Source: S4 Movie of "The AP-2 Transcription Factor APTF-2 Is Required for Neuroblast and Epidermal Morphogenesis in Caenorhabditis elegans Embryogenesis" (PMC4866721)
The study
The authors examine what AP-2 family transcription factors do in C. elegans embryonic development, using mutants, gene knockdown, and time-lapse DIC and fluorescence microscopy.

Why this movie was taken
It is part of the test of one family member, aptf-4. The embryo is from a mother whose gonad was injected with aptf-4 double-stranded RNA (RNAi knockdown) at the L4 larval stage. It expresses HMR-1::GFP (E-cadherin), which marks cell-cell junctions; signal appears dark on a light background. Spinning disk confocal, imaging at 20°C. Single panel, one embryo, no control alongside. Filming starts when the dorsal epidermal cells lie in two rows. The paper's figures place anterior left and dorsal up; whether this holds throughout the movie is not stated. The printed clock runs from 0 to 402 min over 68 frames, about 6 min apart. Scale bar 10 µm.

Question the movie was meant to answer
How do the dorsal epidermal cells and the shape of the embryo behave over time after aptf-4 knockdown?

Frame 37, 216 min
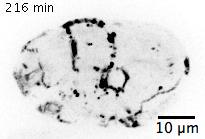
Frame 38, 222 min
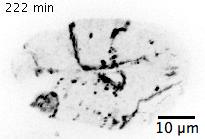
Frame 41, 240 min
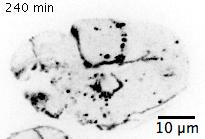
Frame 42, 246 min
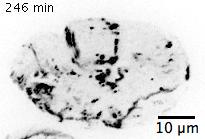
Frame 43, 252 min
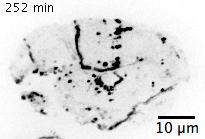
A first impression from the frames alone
A border expected to last breaks into beads: possible premature fusion between epidermal syncytia. Seen: the posterior bar is solid or in thick pieces at 192–204 min, becomes a chain of dots by 210–240, and has no continuous line after about 300 min. Rolls in both directions do not restore it. The anterior bar survives much longer. Established: head hypodermal syncytia stay separate from hyp7 in the embryo, and hyp6 joins hyp7 only in larvae; wild type keeps a similar pair of bars. Inference: if this bar is the hyp6–hyp7 border, its loss could be ectopic early fusion and not merely weak adhesion. The identity of the bar is a guess.

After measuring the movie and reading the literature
One skin-cell border breaks into beads, unexplained
In one filmed worm embryo treated to lower the gene aptf-4, one crosswise border between two large skin territories slowly turned from a line into beads while the neighbouring border stayed whole; whether the cells later joined was not tested, and the slow pace argues that the beading itself was not cell fusion.

What could not be tested comes first. There is one aptf-4(RNAi) embryo, one marker and no cytoplasmic reporter, so fusion is not testable here, the bar's identity is a guess, and no effect can be assigned to aptf-4.

What is seen is clear. Two crosswise cadherin bars bound a large anterior dorsal territory. The posterior one is uneven from 192 min, almost gap-free until 246, broken from about 252 and mostly gone by 324 (coverage 0.87, 0.93, 0.73, 0.40), with one rebound to 0.90 at 300 min. The anterior bar in the same frames stays near 1.0 to 348 min and falls to 0.70 by 402. That excludes bleaching, focus or display as sole cause. The match of these bars to those before the roll at 186-192 min is inferred.

Is it fusion? One early border traced in the same territory, lost when dorsal cells normally fuse, went from full coverage to 0.16 in 30 min and left beads behind. So beads alone do not exclude fusion, but the posterior bar is more than three times slower. Its summed signal is held to about 312 min, as if cadherin first clusters and is lost later. A faint background step between the territories, flat on both sides, also outlasts the beading phase: 5.9 grey levels before and after 250 min. Joined membranes should have evened it out.

After 300 min the step falls to 1.6, while the anterior one falls only to 4.7. This is what late fusion would give. However, the step also follows bar brightness (0.68 over 25 frames), and time and brightness explain it equally well. I count it as a hint.

Controls are partial. Two wild-type bars that could be scored are solid at 288 and 300 min, which counts against ordinary maturation, but they may be other borders. Wild-type seam borders bead late. The aptf-2(qm27) bars turn out of view.

The source paper, in the passages searched and in Figs 2, 9, S17 and S6-S7 Tables, says nothing of this border or of fusion. The nearest opened paper, PMC5821396, reports fragmented HMR-1 with dots in hmp-1 mutants. What remains is one later, border-specific example.

Verdict: real, slow, border-specific beading in 1 of 1 embryo; cause untested; most likely a junction change in an arrested embryo, with premature fusion about one in four to one in five.

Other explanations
A. Premature hyp6-hyp7 fusion, about 25%. No mixing test exists. For: the territory in front formed by border loss and keeps two beads, as a hyp6 would (inference); after 300 min the posterior background step falls from 5.9 to 1.6 grey levels while the anterior one falls from 6.4 to 4.7; the change is on the inner side (about 222 to 225-227) with the large outer territory nearly unchanged, as mixing with a larger partner would give. Against: beading precedes this by about 90 min; pace is over three times slower than the one early border; the step also follows bar brightness (rank correlation 0.68; partial correlations: time -0.53, bar 0.54), so blur cannot be separated from mixing; inner level stays dark near the bright anterior bar, which points to some blur.
B. Ordinary late junction maturation, with or without bleaching, about 10%. For: wild-type seam borders bead: HMP-1 variation 0.23-0.29 at 198-222 min, 0.67 at 318, 0.54 at 366; HMR-1 0.03-0.23 to 258 min, 0.34 at 312. Against: later, other borders; HMR-1 seam at 282 and 300 min is still even (0.11-0.12); anterior bar does not follow in step.
C. Roll, focus or projection artefact, under 5%: both bars are followed through many rolls.
D. Mechanical tearing: not separable from the best reading; no leak is visible at the bar, but this marker would not show one reliably.

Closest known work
Nearest: PMC5821396 (opened, passages). hmp-1(zu278) embryos have fragmented HMR-1::GFP junctions beyond 1.5-fold, most prominent in the head (H1), with HMR-1 dots in dorsal/ventral cells. Same: HMR-1 lines become fragments and dots in a morphogenesis-defective epidermis. Left as new: one crosswise border, later, with its neighbour spared, in one aptf-4(RNAi) embryo.
PMC5612239 (opened, passages): DLG-1 on dorsal hyp7 borders disappears from comma to twofold, 13 +/- 1 fusions complete at twofold, retained in eff-1. Differs: programmed fusions.
PMC4723337 (opened, passages): stepwise hyp6 and hyp7 formation with YFP mixing and junction dissolution; unregulated EFF-1 is lethal. Differs: no ectopic hyp6-hyp7 fusion in the passages read.
PMC1460238 (Yochem 1998, not available): title, seen in PMC4723337's reference list, indicates a hyp6-hyp7 fusion; larval timing is background knowledge, unchecked.
PMC8551626 (opened, passages): pha-1 embryos with elongation defects change junction protein levels. Differs: levels, not one border.
PMC12772960 (opened, passages): eff-1 mutants stay unfused. Differs: missing, not extra, fusion.
PMC3150447 (not opened; abstract opening): ELT-1 works through EFF-1 in seam fate. Parallel only.

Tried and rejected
- Bleaching or focus as sole cause: rejected, anterior bar coverage stays near 1.0 to 348 min, though it drops to 0.70 by 402.
- Background step as proof of fusion: tested for bar blur. Within 192-294 min step and bar brightness are not clearly related (0.26, n=14), after 300 likewise (0.39, n=11), but over all 25 frames they are (0.68). Undecided, kept as a hint; post hoc and a few grey levels.
- Puncta counts against S2: no clean control. Wild type ranges 7-31 and rises to 20-27 only at 324-396 min; aptf-2(qm27) is mostly 9-18, without a matching rise.
- Wild-type bars: the 312 min bar has null equal to signal (0.83) and was dropped; the 156 min bars have nulls of 0.32-0.45.
- Wild-type seam trace at 282 min in S3 left the border; dropped. S3 at 306 min is low (0.29), against steady late beading.
- S1 not opened: no junction marker.

